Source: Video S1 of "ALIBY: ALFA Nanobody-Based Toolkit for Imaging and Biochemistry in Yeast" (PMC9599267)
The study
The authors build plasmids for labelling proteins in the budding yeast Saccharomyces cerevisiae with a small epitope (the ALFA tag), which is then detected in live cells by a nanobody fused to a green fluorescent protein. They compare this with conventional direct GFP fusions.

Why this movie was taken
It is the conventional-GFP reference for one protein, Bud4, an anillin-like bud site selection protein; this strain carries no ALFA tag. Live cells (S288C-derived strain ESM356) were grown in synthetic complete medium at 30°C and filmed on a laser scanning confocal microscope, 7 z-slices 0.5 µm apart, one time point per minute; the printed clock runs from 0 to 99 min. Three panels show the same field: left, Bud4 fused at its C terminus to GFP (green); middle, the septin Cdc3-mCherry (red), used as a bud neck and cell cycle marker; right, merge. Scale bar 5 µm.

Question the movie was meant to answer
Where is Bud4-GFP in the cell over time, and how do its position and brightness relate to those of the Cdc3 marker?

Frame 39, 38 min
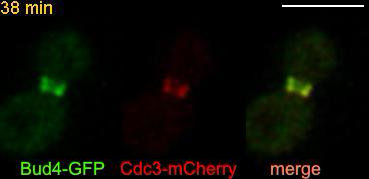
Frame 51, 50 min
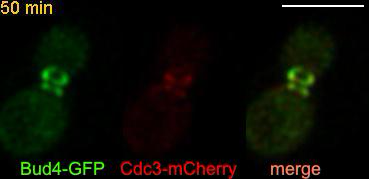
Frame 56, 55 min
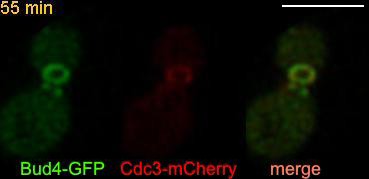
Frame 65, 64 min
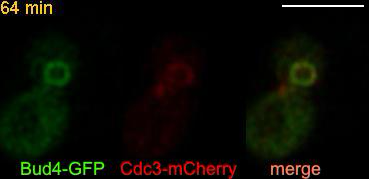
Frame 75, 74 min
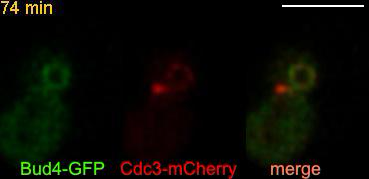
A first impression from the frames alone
The two edges of the mother's dying ring differ in composition: Cdc3 lingers beside the next bud site, Bud4 lingers alone at the far edge. Seen: at 53-56 min the edge of the mother's remnant nearest the shoulder patch carries both proteins, with relatively more Cdc3, while the opposite edge is a distinct Bud4 spot with little or no Cdc3. At 62 min only that far Bud4 spot is left, and a Cdc3 patch without Bud4 lies outside the near edge. Established: Bud4 binds septins and is generally thought to need them at the neck. Inference: the ring may come apart in a polarised order, with septins held or reused on the side facing the new site, and Bud4 may stay at the membrane for some minutes after most Cdc3 has left (anillin-type proteins have lipid-binding domains). Alternatives: the near edge may overlap the lower rim of the daughter's ring and the shoulder streak, and Cdc3 at the far edge may be below detection.

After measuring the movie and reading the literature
Old septin ring fades unevenly beside next bud
In both cells that could be checked (2 of 2), the far side of the mother yeast cell's old division ring became poor in the septin Cdc3 while its partner Bud4 was still there, whereas the side next to the coming bud stayed rich in Cdc3; whether that Cdc3 is old or newly arrived is untested.

A budding yeast mother keeps a septin ring at its old neck while preparing the next bud beside it. The first reader proposed that this ring comes apart unevenly: Cdc3 lingering near the next bud site, Bud4 lingering alone on the far side.

What is missing comes first. Showing reuse of old septin needs photoconversion; Cdc3-free Bud4 needs a brighter septin label and single slices; orientation by the bud site needs many cells. None can be done here. The loss order in the main movie came out mixed.

The asymmetry itself is present in 2 of 2 cells. In the Bud4-GFP movie, frames 54-57, the far edge has Cdc3/Bud4 0.19, the near edge 0.89 and the daughter's ring 0.56. The daughter's ring does not show a matching left-right skew. In the Bud4-ALFA movie, with a different green reporter, the far ratio falls from 0.59-0.71 to 0.32-0.35 in frames 70-77, without an overall fall in the daughter's ring. Again the side keeping Cdc3 is the one beside the new patch.

Several measurements limit this. Weak Cdc3 remains at the far spot. In the main movie the ratio recovers to about 0.7 from frame 58, and at 62 min both colours are near background, so "only Bud4 is left" fails. In the Bud4-ALFA cell Cdc3 leaves the far edge before Bud4 at every setting tried, by 1.5-3.1 min at half-loss. In the Bud4-GFP cell Cdc3 leads only at quarter-loss and lags by about 1 min at half-loss. Septin-first loss is therefore robust in 1 of 2 cells. Bud4 fades at nearly the same time on both edges in the Bud4-ALFA cell. Dim red spots were sometimes badly recovered in the compression test, though normal ones survived.

The near-side Cdc3 is probably mostly the new site's septin. In Bud4-ALFA frames 69-71 red still peaks on the old ring before the patch is bright, which permits retention but equally allows new septin landing there first. Membrane retention of Bud4 is untested.

The source paper prints both cells (Fig 3a) and whole-neck kinetics (Fig 3e), without edges. Fig S1e stills cannot be assigned; Fig S2 has no Bud4 time-lapse. The nearest paper opened reports new septins beside the old ring in 95% of cells (PMC10617600). What is left as new is the compositional difference between the old ring's edges. Seven open-access searches found no report of it.

Verdict: a real but small two-cell asymmetry. Polarised septin reuse and septin-free Bud4 are unproven.

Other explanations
1. Near-side excess is new-site septin, by recruitment or overlap. For: patch abuts the edge; streak visible from about frame 49 (R 28, G 6); S2 near edge lies in the patch's skirt from frame 74. Against: S2 frames 69-71 still peak on the ring (76, 62, 78) while near Bud4 falls, before the patch at x=66-74 is bright; new septin could land there first. 65% for most of the near excess. Does not explain the far-edge dip.

2. Far-edge Cdc3 only below detection, or degraded by compression. For: residual red, poor recovery of some dim injected spots, ratio recovery in 58-64. Against: normal-strength spots survive injection; repeat in S2 in both encodings. 20% as the whole explanation; correct against the word "alone".

3. mCherry bleaching or whole-field channel drift. Against: daughter-ring ratio does not fall overall. Under 5%.

4. Tilt, focus or slice-dependent channel offset. Against: both channels should dim together and the montages are described as maximum projections; daughter-ring sides show no matching skew in the main movie. Not excluded; 10%.

5. Bud4 held by lipid binding without septin. Untested, and not required while residual Cdc3 is present. 10%.

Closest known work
NEAREST: PMC10617600 (opened at keyword passages): in wild type, new septins (Cdc3-GFP) appear next to the old septin ring in 95% (n=60), within 16 min of cytokinesis in 90% of mothers (n=22). Same: a new Cdc3 patch abutting the old ring, which accounts for the near-side patch. Left as new: the near and far edges of the dissolving old ring differ in Cdc3/Bud4, with a Cdc3-poor far edge (2 cells).

PMC8656427 (review, opened at passages): Bud4 at the outer zones stabilises the double ring; in bud4Δ the mother-side ring is preferentially lost. Differs: mother versus daughter ring at splitting.

PMC5413497 (opened at passages): biphasic whole-neck septin loss after splitting, faster without Bud4. Differs: no edge comparison in passages read.

PMC11433133 (review, opened at passages): general account; no polarised old-ring loss in passages read.

Hits not opened: PMC9175976, PMC3050797, PMC12591035. Older papers cited within these (Kang 2013, Wloka 2011, Chen 2020) were not read and could contain such images.

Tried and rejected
My first statement of "about 3 min in both cells" was withdrawn after the settings sweep. Bleaching: rejected by the daughter ring. Compression as main cause: rejected by spot injection for normal-strength spots only. Merge red as primary measure: rejected, inflated by green. Later main-movie ratios (frames 58 on): not used as support, near background. Cdc3-only test in S3 and S4: not usable; in S3 the mother-ring edge overlaps the daughter ring although a string of Cdc3 links the neck to the new site, and in S4 the new site forms on or very near the old ring. S5 (Myo1) and S6 (Exo84) end at the double-ring stage. Fig S1e stills: geometry not assignable.

